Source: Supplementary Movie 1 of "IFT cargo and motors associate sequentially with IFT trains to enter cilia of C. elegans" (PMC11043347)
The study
The authors film single fluorescent molecules of intraflagellar transport (IFT) motors and cargo in the PHA/PHB chemosensory neurons in the tail of living young adult worms, sedated with levamisole, to ask how they enter the cilia (about 8 µm long).

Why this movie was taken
It compares two ways of lighting the sample. Both panels show IFT dynein tagged with eGFP (XBX-1::eGFP), shown in grey, under 491 nm laser light, which also bleaches the tag. Left: aperture open, beam about 30 µm wide. Right: aperture closed, beam about 10 µm wide (small-window illumination microscopy, SWIM). Arrowheads mark the bases of the two cilia (base 1, base 2); 'tips' marks their far ends. Imaging ran for 25 min at 6.6 frames per second; the movie is shown from 20 min onwards. Clock in min:sec, 20:00 to 22:18. Scale bar 2 µm. It is not stated whether both panels show the same worm.

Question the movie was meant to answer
After 20 min of imaging, what IFT dynein signal can be seen with each beam width, and where?

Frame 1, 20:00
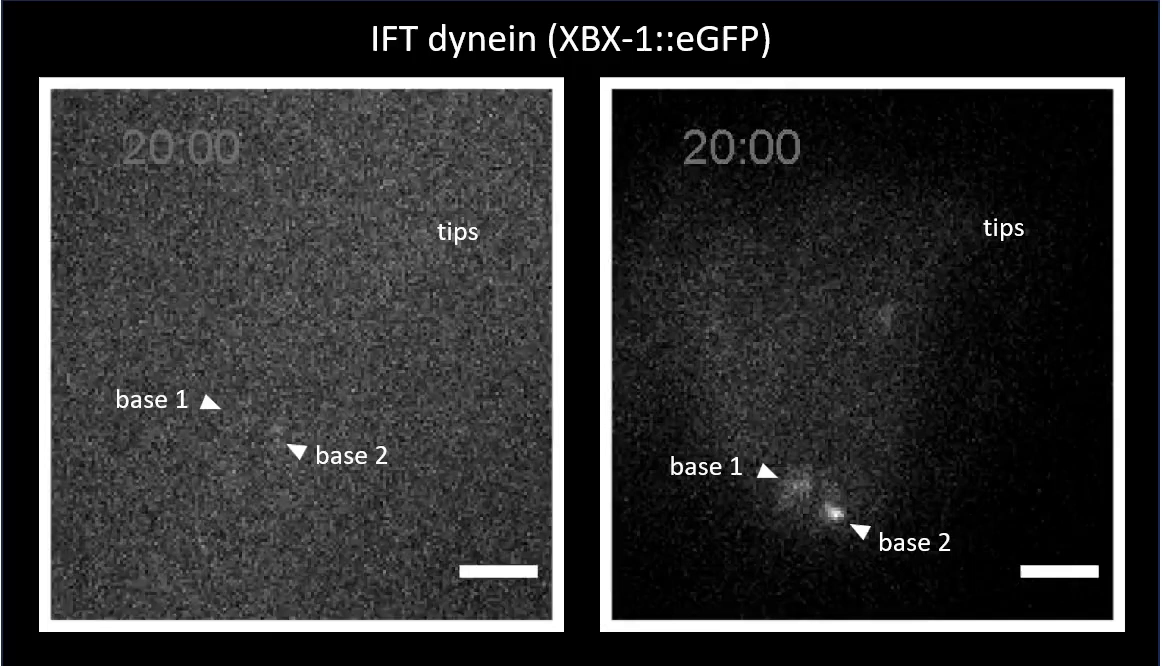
The phasmid neurons PHA and PHB each end their dendrite in a sensory cilium, which makes no protein of its own and depends on IFT for supply. From other work, kinesin-II and OSM-3 pull IFT trains from base to tip, carrying IFT dynein as inactive cargo; at the tip, and for single motors anywhere along the cilium, dynein can switch to driving and run back to the base (PMC5331336). XBX-1 is a light intermediate chain of this dynein, so its eGFP marks the motor both as passenger and as driver. Dynein collects at the ciliary base, where trains assemble.

Bleaching destroys the tag's fluorescence, presumably leaving the motor working, so after 20 min any visible dynein either escaped the light or arrived recently. In these dendrites dynein arrives by slow diffusion, not by directed transport (PMC11970479), so the test is whether a narrow beam spares a nearby reserve that keeps feeding fresh molecules in.

With the wide beam, the cilia now show almost no labelled dynein, at most a trace near base 2. With the narrow beam, labelled dynein sits compactly at base 2 and more diffusely at base 1, and a faint patch lies farther out toward the tips, possibly dynein on a train. This fits resupply from the unlit dendrite, but one frame cannot show movement, and the panels may differ in contrast scaling or worm.

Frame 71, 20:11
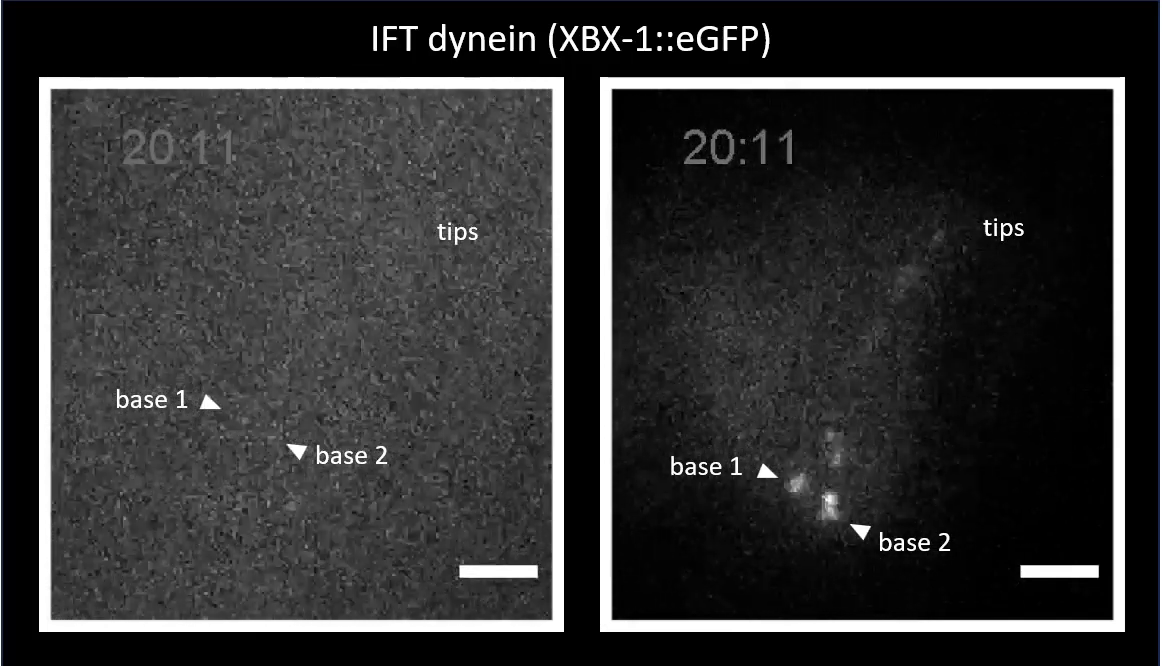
With the narrow beam, labelled dynein leaves both bases on outward trains while the bases are restocked, which supports steady resupply from the unlit dendrite. A group at base 1 sets out just after 20:03, at roughly 0.4 µm/s and then near 1 µm/s, and separates into two by 20:07. The leader reaches about 4.5 µm, barely advances from 20:08 to 20:10, then moves on toward the tips: a pause within an outward run. Two further groups start out around 20:09, one apparently from each base, and lie about 1.5 µm along by 20:11.

Base 2 almost vanishes near 20:03, returns and is strong by 20:09; base 1 fades as its group departs, then recovers. Since bleached eGFP rarely recovers, the likeliest source is fresh XBX-1 arriving. Blinking or dynein returning from the cilium could contribute.

Before this, the distal patch of 20:00 is succeeded within about a second by label some 3 µm nearer the base. That could be a return, but it is faint and fast enough to be a different motor.

With the wide beam, only faint label drifts on the dendrite side of the bases, with no sustained signal in the cilia.

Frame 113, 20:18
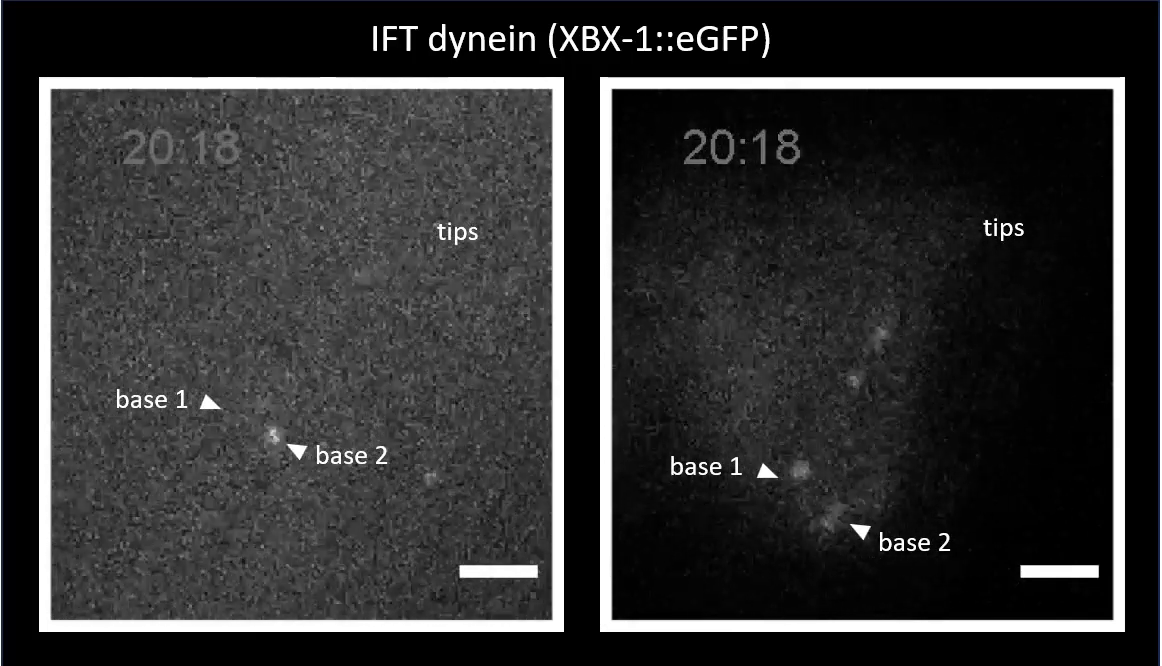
With the narrow beam, IFT trains carry labelled dynein out one after another, from both bases. The brighter group seen beyond the bases at 20:11 reaches about 3.4 µm by 20:13 and 5.7 µm by 20:16, near 0.9 µm/s. A second group leaves base 2 at about 20:12 and a third leaves base 1 at about 20:13; by 20:18 they lie roughly 4.9 µm and 3.2 µm out, where the two cilia overlap in this view. The base 1 group starts at roughly 0.4-0.5 µm/s and passes 1 µm/s farther out. Other work attributes this acceleration to gradual handover from slower kinesin-II to faster OSM-3 (PMC7018031), with dynein as passenger.

The bases vary independently, and much of the loss is departure. Base 2 is nearly empty by 20:15, soon after sending out its second group, and regains only a little. Base 1 keeps a bright group that brightens, then dims and begins to edge tipward by 20:18. Labelled dynein shows intermittently at the tips, but no clear return follows.

With the wide beam, a compact spot appears at base 2 at 20:18, probably a rare unbleached dynein; another lies off the marked cilia and may be unrelated.

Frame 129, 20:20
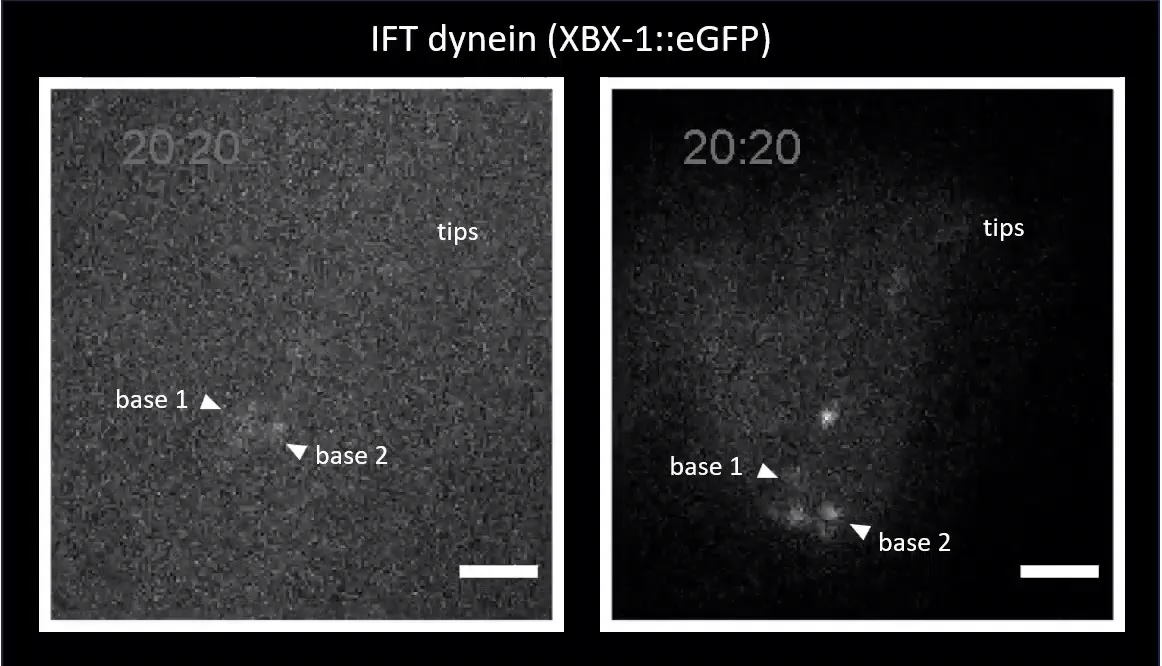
With the narrow beam, a group of labelled dynein leaves base 1 on an outward train. The base 1 signal seen at 20:18 can be followed continuously about 1.5 µm tipward, first at roughly 0.4 µm/s and then nearer 0.8 µm/s. So the earlier dimming at base 1 was at least partly departure, not only bleaching. The slow start again fits kinesin-II. The spot sharpens and brightens on the way, perhaps from better focus or more dynein sharing the train.

Behind it, new labelled dynein appears about 1 µm to the dendrite side of base 1, where resupply would enter, though it lies close to base 2. Base 2 brightens, dims and brightens again. Farther out, the group that left base 1 earlier continues outward at over 1 µm/s, nearing 6 µm by the end as it grows faint.

With the wide beam, the compact spot at base 2 persists, shifting less than 0.3 µm in over two seconds, as if docked on a waiting train. Diffuse label spreads beside base 1 from about 20:19, suggesting a residual supply. Nothing clearly enters a cilium yet.

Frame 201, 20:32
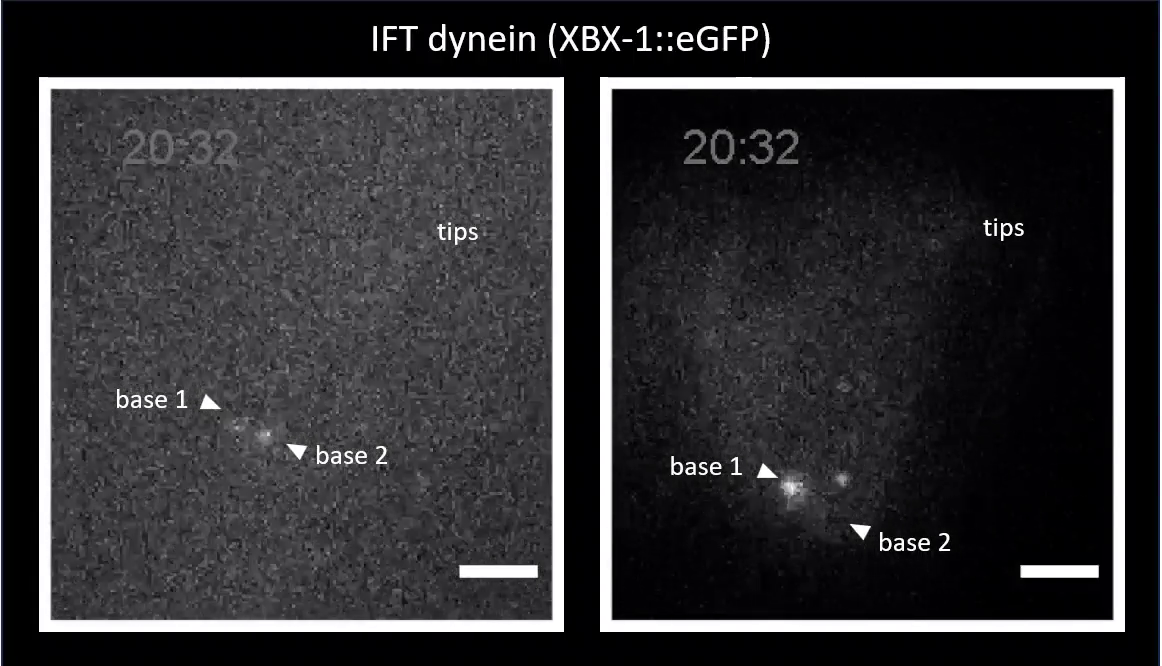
With the wide beam, a single labelled dynein now makes a complete outward run and starts back. The spot that had stayed at base 2 since 20:18 leaves at about 20:21 at roughly 0.5 µm/s, is midway along by 20:25 and reaches the tips at 20:29, averaging 0.8-0.9 µm/s beyond the base. It stays there for about a second, then moves baseward and fades to a faint signal 5-6 µm out by 20:32: passenger turned driver. Label at base 1 stays diffuse, while base 2 regains a compact spot by 20:27 that does not move. Wide illumination depletes the visible pool without abolishing delivery.

With the narrow beam, labelled dynein probably gathers at base 2, waits, then boards an outward train. The base 2 signal becomes compact by 20:26, peaks at 20:28, dims, and by 20:32 base 2 is dark while a weaker spot lies about 0.8 µm tipward, implying roughly 0.4 µm/s, again the slow kinesin-II start. Base 1 refills strongly as base 2 empties.

Farther out, the earlier train continues at about 1 µm/s until 20:22, and a second follows at about 0.8 µm/s until lost at 20:27. Labelled dynein at the tips from 20:30, still edging outward, fits the second train's arrival. Nothing clearly returns.

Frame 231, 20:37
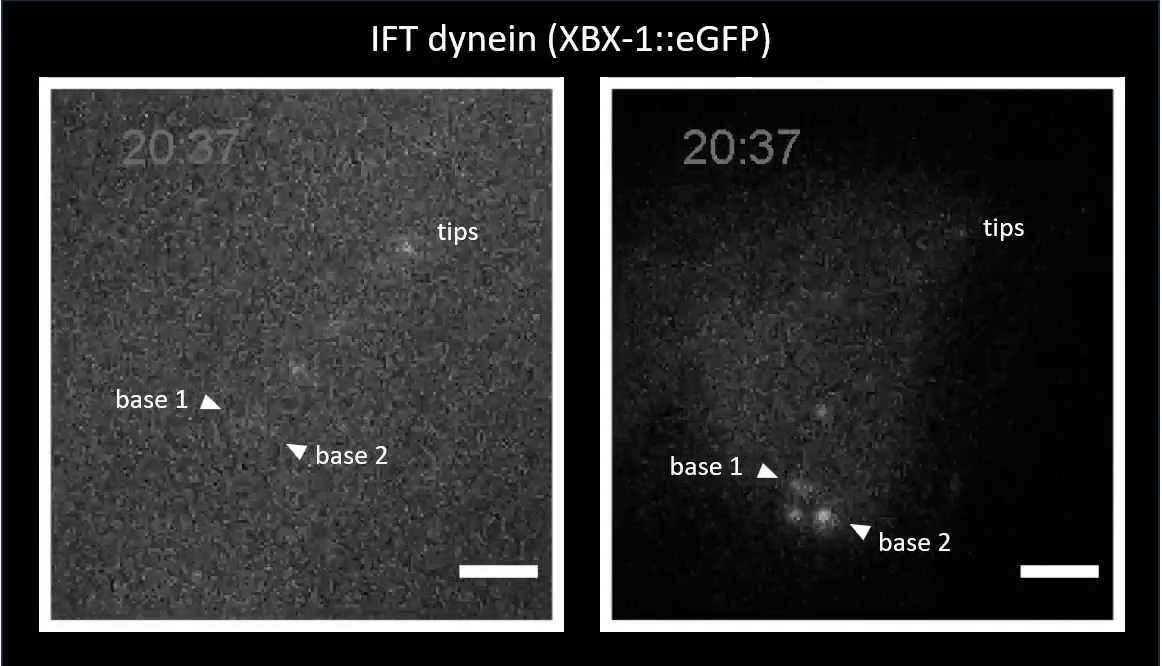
With the wide beam, labelled dynein can again be followed into a cilium. A spot lingers at base 2 for about 7 s, barely moving until 20:34, advances at roughly 0.3-0.5 µm/s, then approaches 1 µm/s by 20:37, about 2 µm tipward. This sequence fits dynein docking on a waiting train, starting on kinesin-II and gaining OSM-3 drive. Meanwhile the motor that had turned back at the tips continues baseward, faintly, to about 3 µm from base 2 by 20:36, at roughly 0.8 µm/s, and then stalls. A third spot appears abruptly about 5 µm out at 20:35, with no visible approach, so its tag may have recovered from a dark state; it moves outward at about 0.5 µm/s and is slowing by 20:37. With so few tags fluorescing, each may be a single motor, though counting is not possible here.

With the narrow beam, the spot beyond base 2 edges outward before fading, and base 1 dims and stretches toward the dendrite. By 20:37 labelled dynein lies about 2 µm beyond base 1, having set out from there at about 20:35, while two new spots appear at base 2 and on base 1's dendrite side. That pattern supports departure followed by resupply.

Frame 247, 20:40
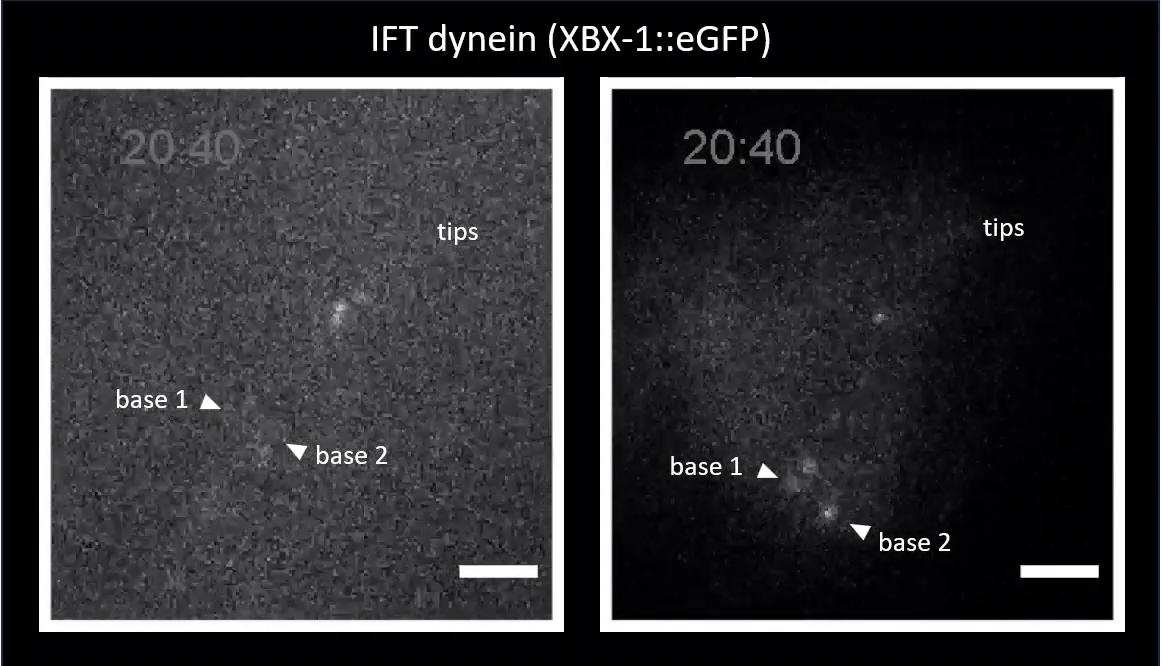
With the wide beam, a second IFT dynein switches from passenger to driver. The labelled dynein that had been slowing toward the tips reverses near 6 µm at about 20:37.5 and, by 20:40, can be followed about 1.5 µm back toward the base, averaging roughly 0.6-0.7 µm/s. This is the brightest return so far, probably resolved because few fluorescent tags remain. It turns without reaching the far end of the visible cilium; in other work single IFT dyneins reverse anywhere along the cilium, and most switch within a fraction of a second (PMC5331336). The activation itself is not visible here.

Meanwhile the dynein followed from base 2 continues outward another 1.8 µm at a similar mean speed. The motor stalled ahead of it shifts about 0.8 µm outward, then nearly stalls again, and the two become hard to separate. Outgoing and returning dynein converge mid-cilium, although the two cilia overlap. Faint label reappears at base 2.

With the narrow beam, an outward group covers nearly 3 µm at about 1 µm/s, consistent with OSM-3 drive. Both bases fluctuate but retain labelled dynein, consistent with continued resupply.

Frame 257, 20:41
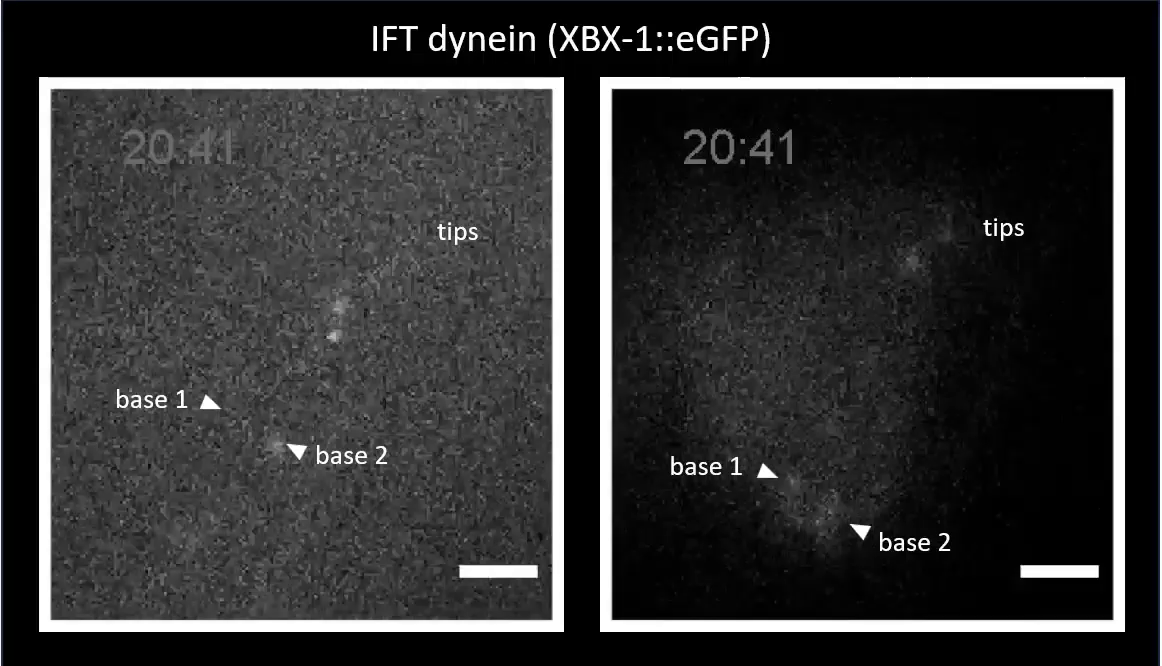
With the wide beam, labelled dynein separates again after the mid-cilium meeting. By 20:41 one spot lies about 0.8 µm on the base side of another, after travelling baseward at roughly 0.5 µm/s, while its neighbour stays almost in place. The simplest reading is that the dynein-driven return continues past a paused or slow molecule. An outbound motor turning mid-cilium is possible, because identities were lost while the spots overlapped.

At base 2, labelled dynein appears as a compact spot, stays put for about a second, then dims and shifts slightly back toward the arrowhead. It does not enter the cilium here; it may have failed to join a train, or may be bleaching.

With the narrow beam, the outward group covers another 1.7 µm toward the tips at about 0.9 µm/s. A weaker spot leaves base 1 tipward, then fades. Base 2 dims, brightens and dims within two seconds, too fast to separate resupply from blinking.

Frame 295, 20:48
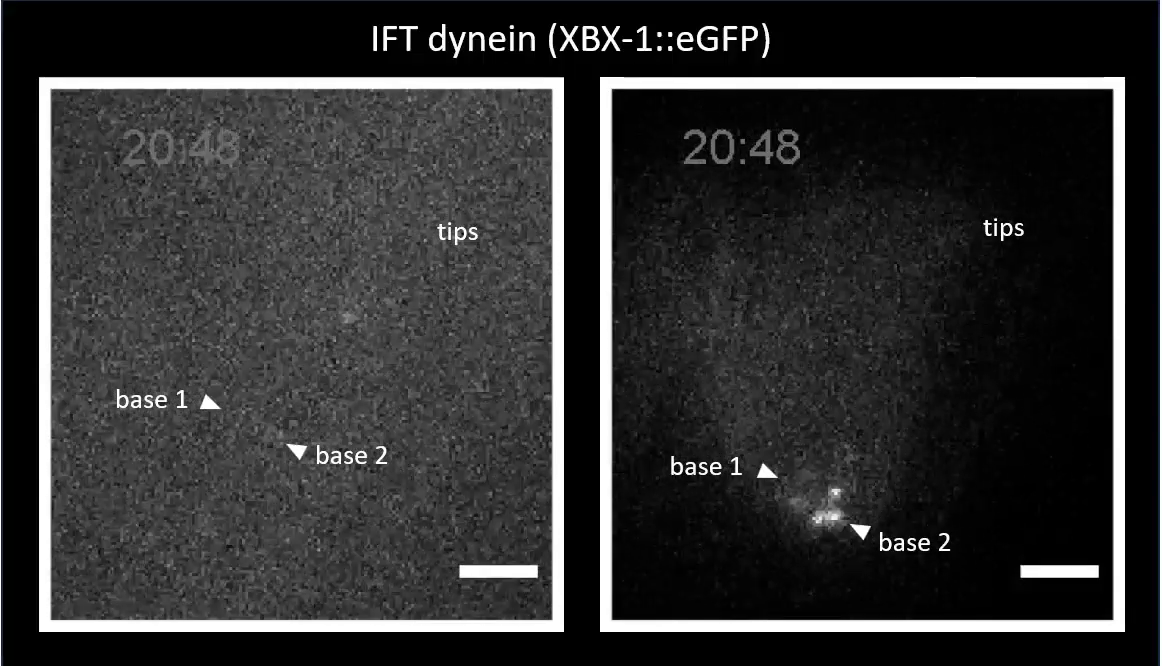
With the narrow beam, labelled dynein builds up at base 2 and then disperses, consistent with trains loading from the unlit dendrite. A compact spot appears there by 20:42, dims briefly, brightens until 20:46 with almost no movement, and by 20:48 has given way to three spots. One lies about 0.6 µm tipward, implying near 0.5 µm/s if it came from this cluster, the usual kinesin-II pace; the others stay at the base. Farther out, the outward group reaches the tips at 20:43, turns within about half a second and can be followed 1.2 µm back by 20:45, at roughly 0.8 µm/s.

With the wide beam, the baseward spot leaves its stationary neighbour at about 1 µm/s, strengthening the case for a dynein-driven return. It slows within about 1 µm of base 2, where other work finds returning trains decelerate in the transition zone (PMC5331336), and is gone after 20:45. The compact spot at base 2 behaves differently: from 20:44 it gives way to a diffuse cloud that spreads about 2 µm into the dendrite within a second or two, as expected if docked dynein lets go and diffuses away. The neighbour stays nearly still for three seconds, then fades; by then fainter label is moving baseward from the distal cilium, one spot reaching about 3.7 µm by 20:47.

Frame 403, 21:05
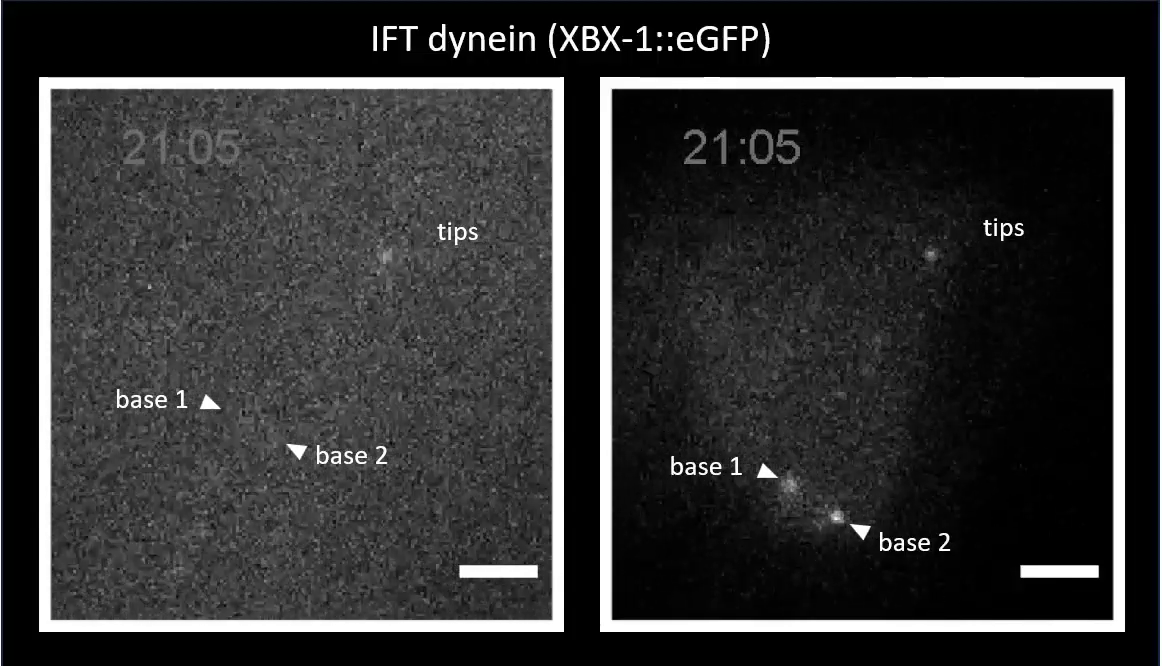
With the narrow beam, base 2 now works as a waiting and dispatch site for IFT dynein. The labelled dynein that had left its cluster covers about 2 µm between successive sightings to 20:53, at roughly 0.8 µm/s. Another spot, first seen about 1.6 µm out at 20:48, crosses it and moves back to base 2 by 20:50, the first dynein seen to re-enter this base. Meanwhile a compact group at the base barely moves for about 11 s, with label added beside it by 20:56; such waiting probably precedes loading onto a train. Label at the tips from 20:51 probably also turns back, faintly, about 2 µm by 20:55.

Two more spots then leave base 2 in succession. The first averages nearly 0.6 µm/s, then about 0.9, and nears the tips by 21:05; the second starts at about 0.7 µm/s and fades mid-cilium. A third leaves base 1 at about 21:02. The quickening again fits OSM-3 taking over. Base 2 is nearly empty at 21:02, more than these departures readily explain, so bleaching or blinking probably contributes. Both bases regain label by 21:05, consistent with dendritic resupply.

With the wide beam, two dyneins head home. The faint mid-cilium spot runs from about 3.6 µm to within 0.3 µm of base 2 between 20:48 and 20:51, slowing near the base. A spot near the tips appears at 21:03 and creeps baseward at about 0.3 µm/s; it is already visible before the brief spot at base 2 fades, so it is a different motor.

